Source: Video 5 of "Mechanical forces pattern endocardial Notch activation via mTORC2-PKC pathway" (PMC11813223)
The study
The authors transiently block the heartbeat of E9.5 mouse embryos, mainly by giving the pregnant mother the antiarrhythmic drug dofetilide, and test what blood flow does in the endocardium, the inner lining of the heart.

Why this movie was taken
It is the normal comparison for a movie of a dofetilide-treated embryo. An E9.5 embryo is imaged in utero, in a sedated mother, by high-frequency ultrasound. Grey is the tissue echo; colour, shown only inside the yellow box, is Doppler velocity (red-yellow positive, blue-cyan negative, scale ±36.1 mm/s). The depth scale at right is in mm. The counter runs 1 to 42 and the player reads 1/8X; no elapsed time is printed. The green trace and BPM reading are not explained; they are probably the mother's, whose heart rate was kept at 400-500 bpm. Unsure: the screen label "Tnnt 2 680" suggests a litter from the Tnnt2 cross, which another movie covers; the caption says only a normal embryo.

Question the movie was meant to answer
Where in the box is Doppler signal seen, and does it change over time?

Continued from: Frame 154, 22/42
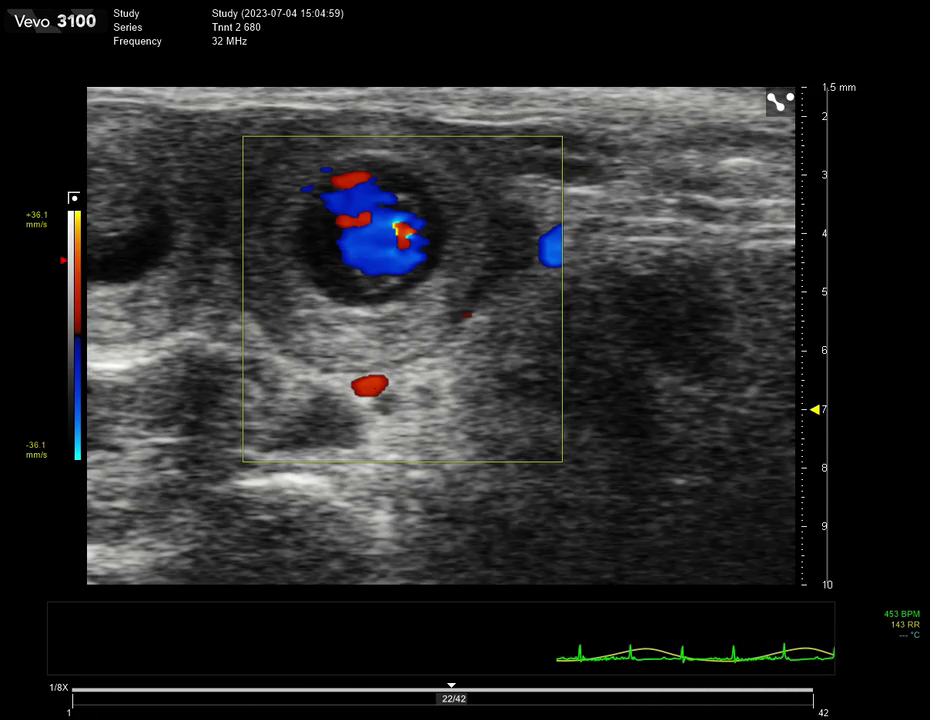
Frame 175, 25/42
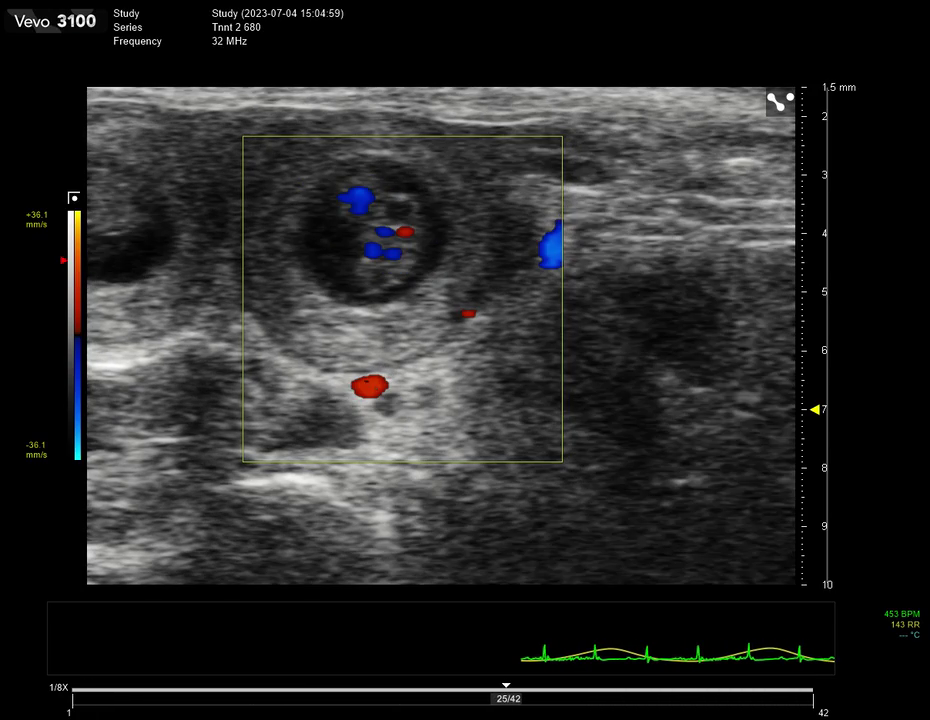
The embryo's driven flow runs down over about 90 ms, probably as one contraction or filling phase ends, and endocardial shear should fall with it. Negative flow slows by 24 without losing much breadth, then breaks within one count into small slow islands. The conceptus stays almost still throughout, so plane movement is unlikely to explain the loss. Inner flow also faded at the matching stage of the previous breath, near 11, but it was positive then, so the breath does not set its direction.

As the surge slows, its extreme velocities vanish, but a small positive spot persists and at 25 lies beside slow negative flow. Wrapping explains the fast upper core, whereas this remnant is better read as counter-flow, perhaps an eddy or opposed limb.

Near the upper conceptus margin, the positive strip and outer specks disappear as the inner surge slows, fitting flow or membranes moved by the embryo's own beat; a negative patch about 0.6 mm wide remains, perhaps a separate embryonic vessel.

The deep maternal vessel quickens 30-65 ms after its spike and shrinks by about 95 ms, again following the mother's pulse.

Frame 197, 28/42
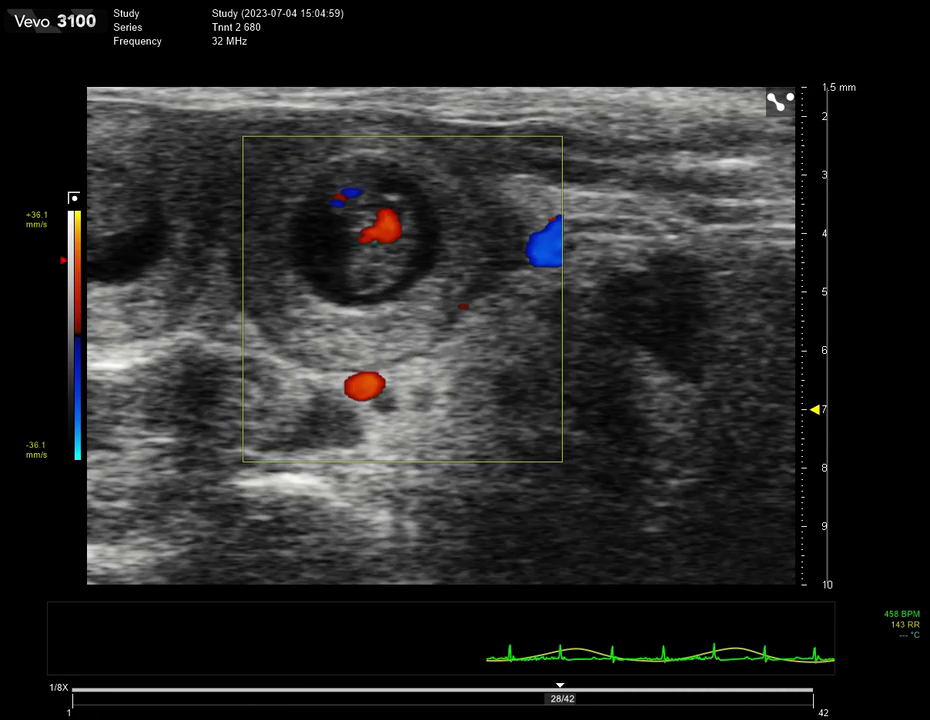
The embryo's blood reverses, probably as the heart moves from one phase of its cycle to the next. The last negative islands nearly vanish by 26, and a small positive spot with a fast core appears at 27 beside a trace of negative flow. Within another 30 ms or so, it spreads into one positive patch about 0.7 mm wide. Endocardial shear there would fall and then rise in the opposite direction. The patch lacks the extreme velocities of a wrapped negative jet.

Positive flow also emerged around counts 2 and 14, again suggesting a beat near 390 ms. However, the probable breathing wave repeats about every 415 ms and is near its trough now, as at 14. My earlier estimates did not allow for this match. The conceptus is still at 26 and starts to slide only as positive flow spreads, so breathing could contribute to the growth at 28 but not to the loss of negative flow.

Negative flow at the upper conceptus margin shrinks to mixed-sign specks as inner flow grows, so it is not simply feeding this stream. The deep maternal vessel swells and speeds up about 20 ms after a new spike, and remains fast at 28.

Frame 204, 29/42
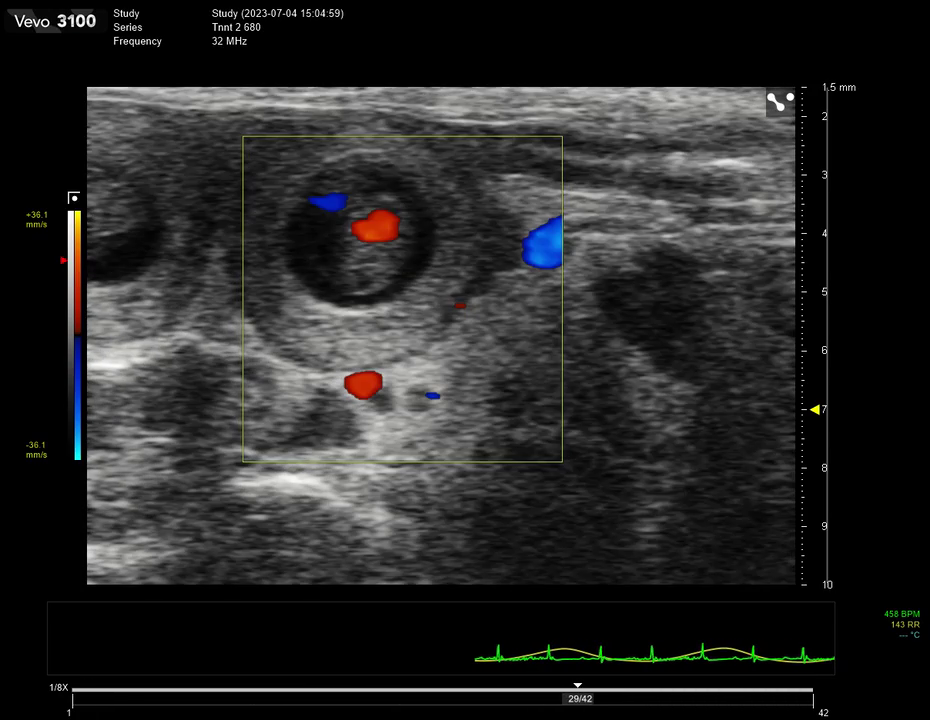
The embryo's heart probably keeps driving blood in the positive direction for another 30 ms or so, so the reversal at 27 was the start of a sustained phase rather than a flicker. The positive stream gathers into a more compact patch, about 0.8 mm wide and at similar speed, so endocardial shear there is probably sustained. Contraction and filling remain indistinguishable.

Negative flow at the upper conceptus margin consolidates from mixed-sign specks into one patch about 0.65 mm wide. It strengthens while inner flow persists, so its dip at 28 was no sign of an inverse link between the two; a separate embryonic vessel still fits. The pairing recalls count 2, but the conceptus still shifts slightly and the breathing wave is still low, so breathing remains an alternative.

The deep maternal vessel shrinks and slows about 85 ms after its spike, whereas the box-edge vessel speeds up. That suggests different pulse delays, or movement changing their sampling. The small negative signal beside the deep vessel returns.

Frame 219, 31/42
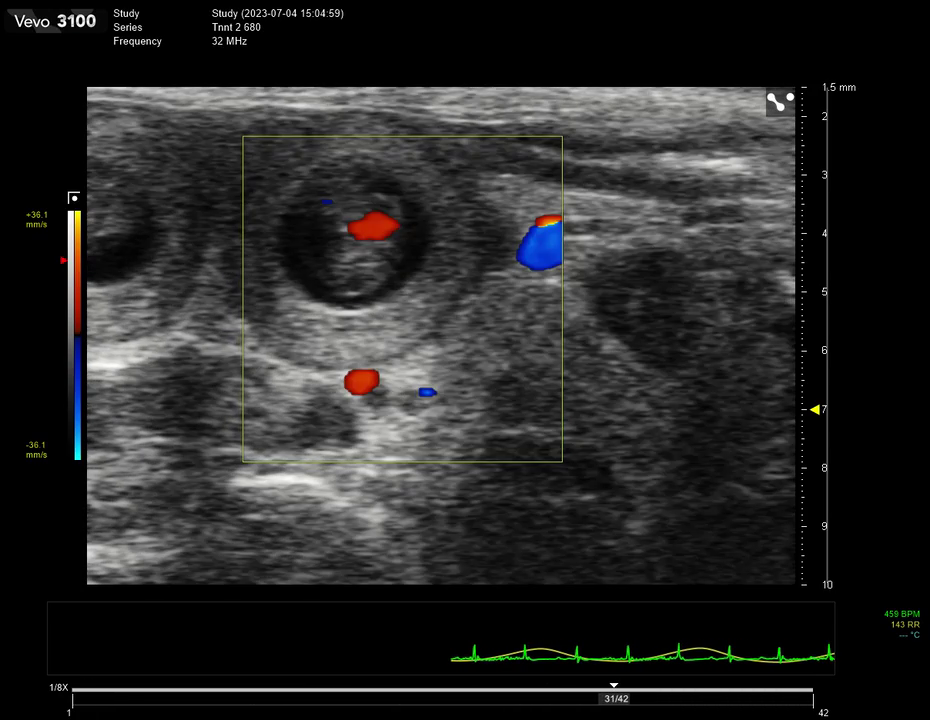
The embryo's heart probably keeps driving blood in the positive direction, now more gently. Since 27 this phase has lasted about 120 ms, long enough for a contraction or filling. The inner stream stays 0.8-0.9 mm wide but loses its faster core, so endocardial shear there is probably easing without stopping.

At the matching point of the previous breath, near 17, inner signal had almost vanished and its remnant was negative. Breathing alone therefore does not set this flow, but the contrast also argues against an exact 390 ms repeat.

Negative flow at the upper conceptus margin dwindles to a speck while the inner stream persists, which fits a separate vessel, though the conceptus shifts as the breath begins to rise.

The deep maternal vessel shrinks slightly by 31, just as a new spike appears, again fitting late maternal diastole. At the box edge wrapping returns while the vessel's interior slows, so altered sampling is likelier than a simple pulse. The small vessel-like signal nearby keeps its sign.

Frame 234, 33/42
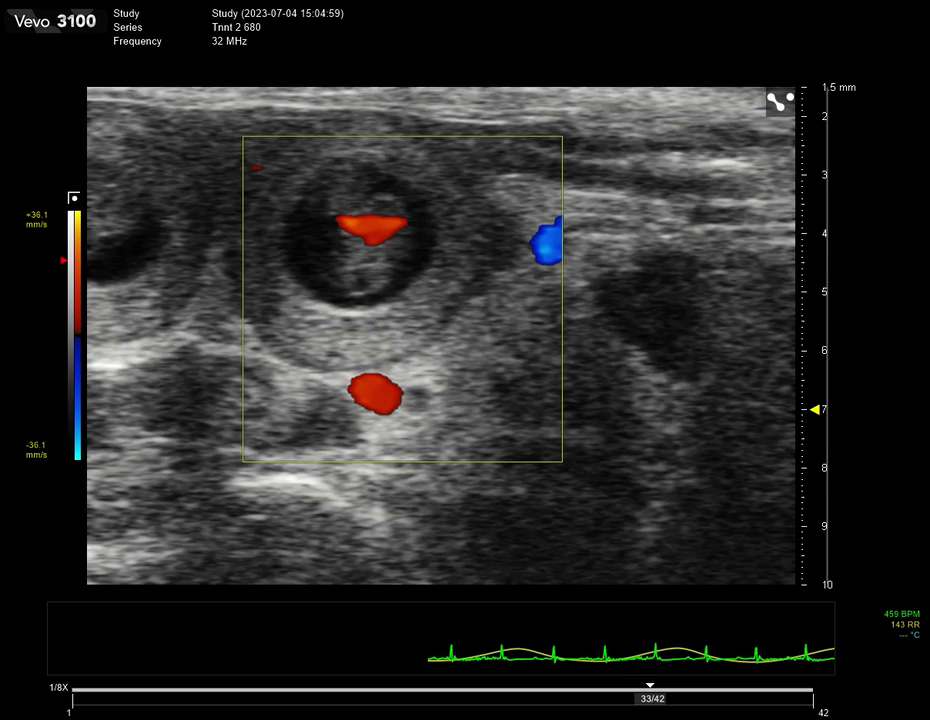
The embryo's heart probably drives a second positive surge before the first has ended, so the easing at 31 was a dip rather than a run-down. Within about 60 ms the inner stream sends out a narrow arm, then broadens to roughly 1.2 mm with faster flow at one end, and endocardial shear there is probably rising. The double surge in counts 2-8 had similar spacing, roughly 120-150 ms, which again fits two phases of one beat, though chambers remain unresolved.

The conceptus slides about 0.1 mm across the beam at 33 as the probable breath rises, so the plane may contribute. However, the same breath stage gave broken-up positive flow near 5-6 and broad negative flow at 19, so breathing sets neither the size nor the direction of this flow, and a 390-425 ms beat fits poorly.

The box-edge vessel loses its wrapped part and the small neighbour disappears, exactly as at 19, supporting plane movement there. The deep vessel again doubles and gains a second lobe about 45 ms after its spike, as it did in the two earlier breaths, so breathing probably shapes this swelling as well as the maternal pulse; it then slows while embryonic flow strengthens.

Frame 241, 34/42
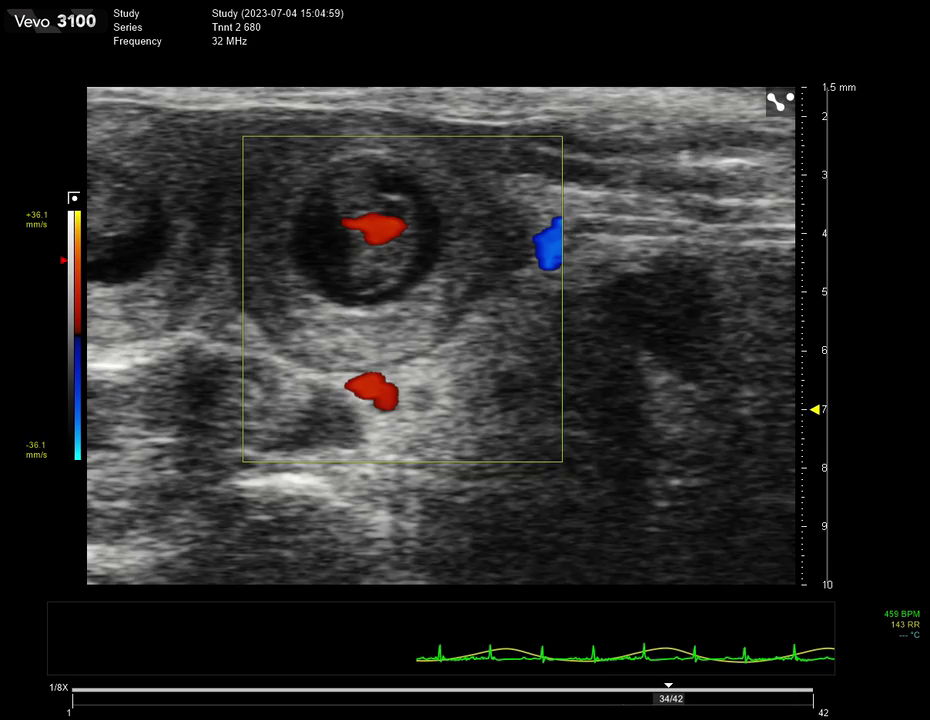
The embryo's heart probably still drives blood in the positive direction, but its second surge seems to have peaked near 33 and begun to ease. Within about 30 ms the inner stream loses its faster flow and narrows to an arm at the end that had been fastest, while staying about 1.1 mm wide. Endocardial shear there is probably falling. The change spans only one count, and the conceptus slides about 0.15 mm across the beam as the probable breath crests, so a moved plane could contribute.

Positive flow has now lasted more than 200 ms since 27. At the matching breath stage, near 20, negative flow was strongest, so breathing still does not explain flow direction. A phase this long makes my 390 ms beat less likely, perhaps because the embryonic heart is slower under maternal sedation.

The deep maternal vessel shrinks and becomes notched between two lobes about 105 ms after its spike. It did the same at 20, so the passing breath explains this at least as well as decay of a maternal pulse. Both flows ease together here, so this count does not help separate the two pumps.

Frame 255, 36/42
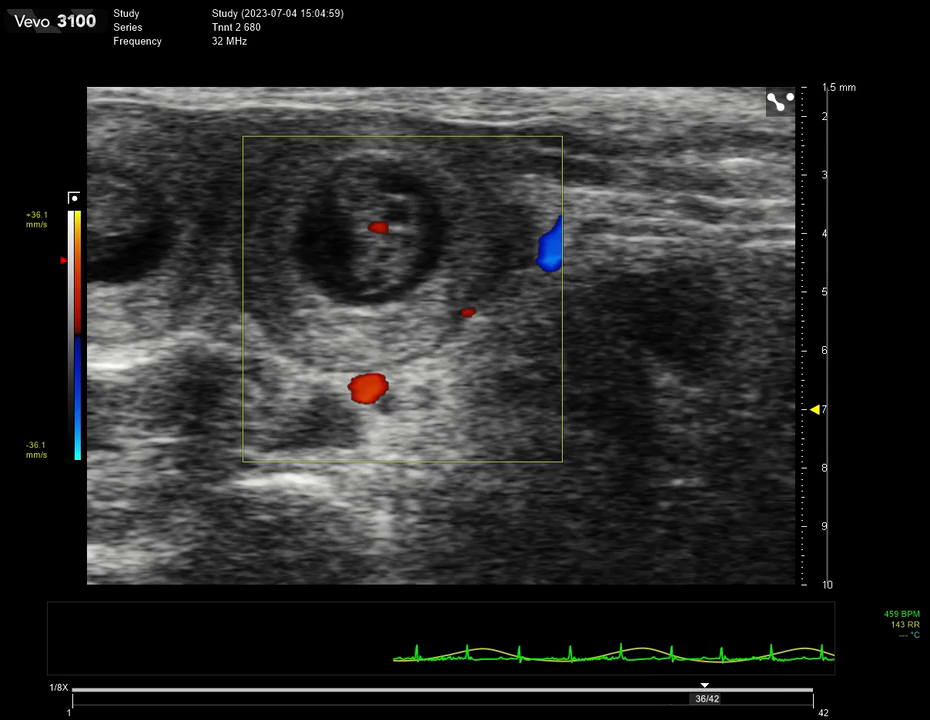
The embryo's heart is probably ending its positive-flow phase, so the easing at 34 was the start of a run-down. The inner stream narrows to about 0.6 mm at 35 and 0.3 mm at 36, slow and never reversing, and endocardial shear there is probably falling toward its minimum. The conceptus moves only about 0.03 mm per count as the breath falls, so plane movement probably plays a small part; near 22, at the matching stage, negative flow was broad.

This double-surged positive phase has lasted roughly 300 ms since 27, close to that of counts 2-10. If these are equivalent, the cycle is about 25 counts or 760 ms (nearly 80 beats per minute) and my 390 ms estimate was too short. That is slower than E9.5 embryos in culture, about 110-125 (PMC3229565), perhaps because of sedation, and the positive flow at 14-15 still needs explaining. It predicts quiet next.

The deep maternal vessel is smallest as a new spike appears, then swells and quickens about 35 ms later while embryonic flow fades, again supporting separate pumps.

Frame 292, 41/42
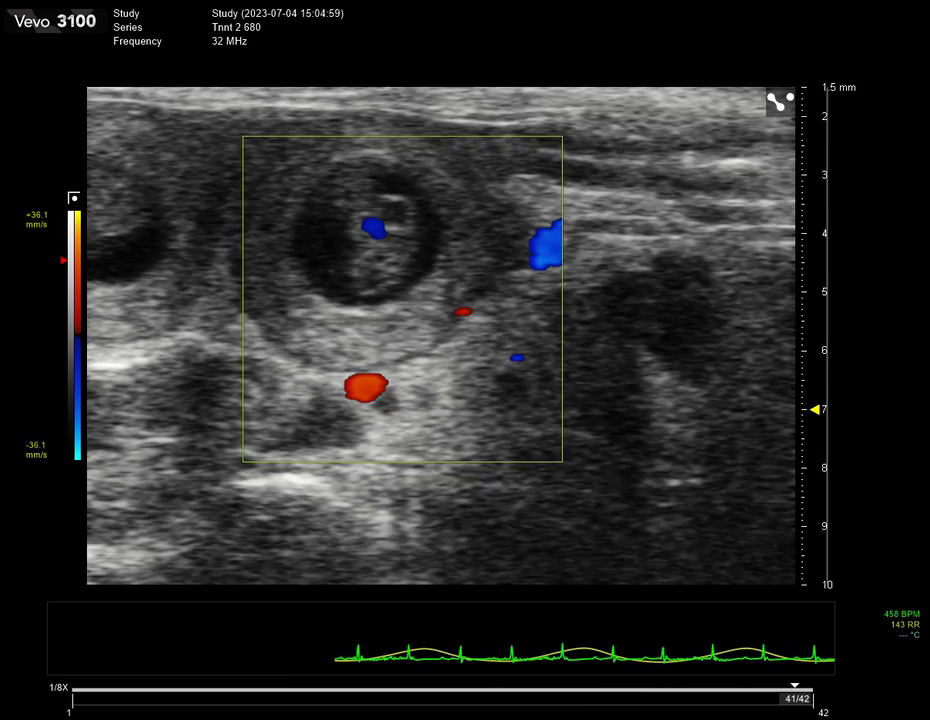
The embryo's heart probably passes through its quiet phase and starts to drive blood the other way, as the longer cycle predicted. Inner flow is undetectable at 37-38, returns as two small positive specks at 39, becomes a negative patch flanked by positive flow at 40, and is a negative patch alone, about 0.4 mm wide, at 41. The conceptus is still from 37 to 39, so the silence and first return are unlikely to be plane movement. Endocardial shear there would fall, then rise in the opposite direction.

Counts 11-17 ran in nearly the same order: quiet, positive with negative, opposed streams, then small negative flow. The positive flow at 14-15, which I could not explain, therefore looks like a brief transition before the negative phase. The offset is about 25 counts, giving roughly 760 ms or nearly 80 beats per minute, though fewer than two cycles are sampled. Near 28, at a matching breath stage, flow was positive, so breathing does not set direction.

The deep maternal vessel shrinks by 38-39 and swells with a new spike at 40, keeping its own faster rhythm.

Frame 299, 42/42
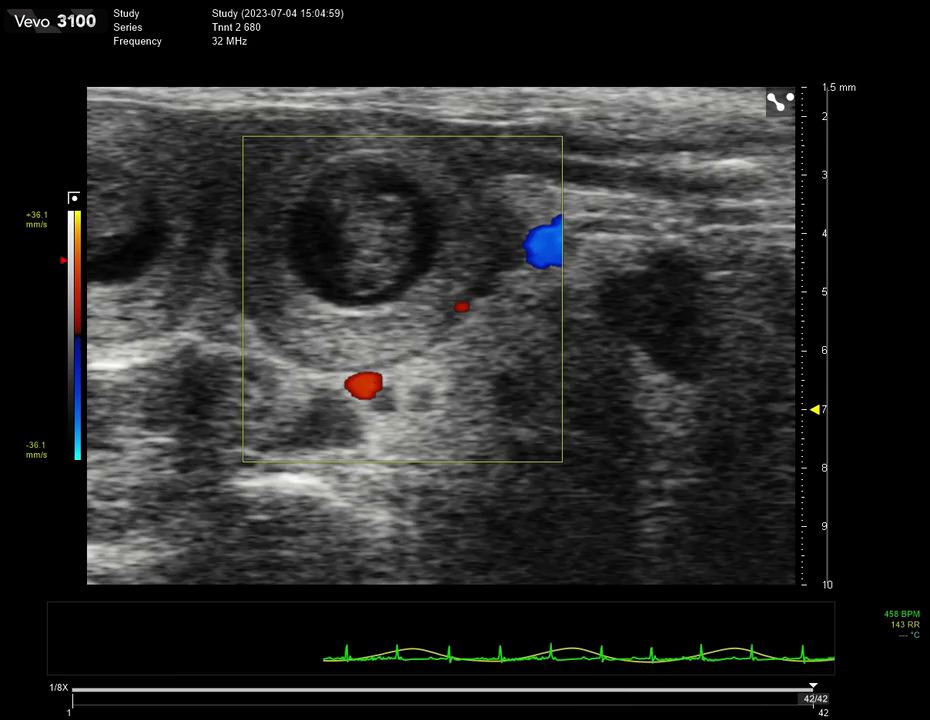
The embryo's blood falls below detection, probably in a brief lull as the heart enters its next phase, so endocardial shear may be low. The small negative patch at 41 disappears within about 30 ms. At 16, flow also vanished between the opposed streams and the negative phase, a gap I left out when matching the cycles; including it makes the offset nearer 26 counts, or about 790 ms. However, the conceptus slides again and the embryo's internal echoes change, as at 16, so the plane may have moved off the flow. The movie ends before the predicted negative surge, leaving the cycle length tentative.

The presumed maternal vessels keep flowing: the deep one shrinks and slows about 85 ms after its spike, fitting pulse decay, while the box-edge vessel broadens slightly. Across the movie, the embryo's signal comes, goes and reverses while those vessels persist. Flow at the upper conceptus margin, present at 1-5 and 19-31 only, fits the same long cycle rather than the breath. This fits an intermittent, beating embryonic pump, the normal reference for dofetilide treatment, although contraction and filling were never resolved.

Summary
The embryo's looped heart pumps blood, and that flow shears its endocardium; the mother's separate circulation supplies the surrounding uterus. Timed from the probable maternal heart rate, each count lasts about 30 ms and the movie about 1.25 s. Inside the embryo, opposed signals at count 1 became a positive stream that surged twice (2-10), then fell below detection (11-13). Opposed streams (14-15) and another lull led to small negative flow (17-18) and a broad negative surge (19-25), partly wrapped at its peak. Flow reversed at 26-27, surged twice in the positive direction to 36, vanished at 37-38, returned as specks, turned negative by 41 and vanished at 42. Endocardial shear probably rose, fell and reversed accordingly. The order fits a tentative 760-790 ms cycle, sampled less than twice. Probable breaths come about every 415 ms and slide the conceptus across the beam but hardly along it. They may change what is sampled but do not set flow direction, and inner flow also vanished while the conceptus was still. The presumed maternal vessels persisted: the deep one quickened after most maternal spikes, but its largest swellings, at 5-6, 19-20 and 32-34, came once per breath.

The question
Doppler signal lies within the embryo, probably in its heart or a large vessel; intermittently at the upper conceptus margin; in presumed maternal vessels deep to the conceptus and at the box edge; and in occasional small spots elsewhere. It changes over time. Inner signal is mixed at 1 and 14, broad and negative at 22, positive at 31 and absent at 11-13, 16, 37-38 and 42, while the two larger outside vessels persist. The movie clearly answers where signal appears and that it changes. It only partly shows a heartbeat: chambers, contraction and a secure period are unresolved, and breathing moves the plane. In the paper's movie of beating and non-beating littermates, one embryo's inner signal also alternates in direction, recurring about every 0.6 s, which supports a cardiac reading here. This movie alone cannot show what dofetilide does.

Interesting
1. The positive phase surged twice, in 2-10 and 27-36. This could mean atrial then ventricular emptying, and a cycle of nearly 80 beats per minute is slower than the 110-125 reported for cultured E9.5 embryos (PMC3229565), perhaps from sedation. Confidence is low to moderate. Longer pulsed-wave Doppler recordings, gated to maternal breathing and taken at several sedation depths, would test both ideas.

2. A small positive area lay within or beside the negative jet at 20-25 and outlasted its fastest flow. Its upper part is probably wrapping, but the remnant could be an eddy or opposed limb, giving nearby endocardium opposite shear. Confidence is low. Repeating with a higher velocity scale would remove wrapping; particle tracking in cultured embryos could map shear.

3. Negative flow at the upper conceptus margin did not copy inner flow count by count, but it was present at 1-5 and 19-31 and essentially absent between and after. That repeats at about 26 counts, like the inner cycle and unlike the breath, so a yolk sac or other embryonic vessel with its own pulse delay is likelier than breathing-moved membranes. Confidence is low to moderate, with fewer than two cycles. Three-dimensional Doppler could trace its connections, and stopping the embryonic heart should abolish embryonic flow but spare breathing motion.

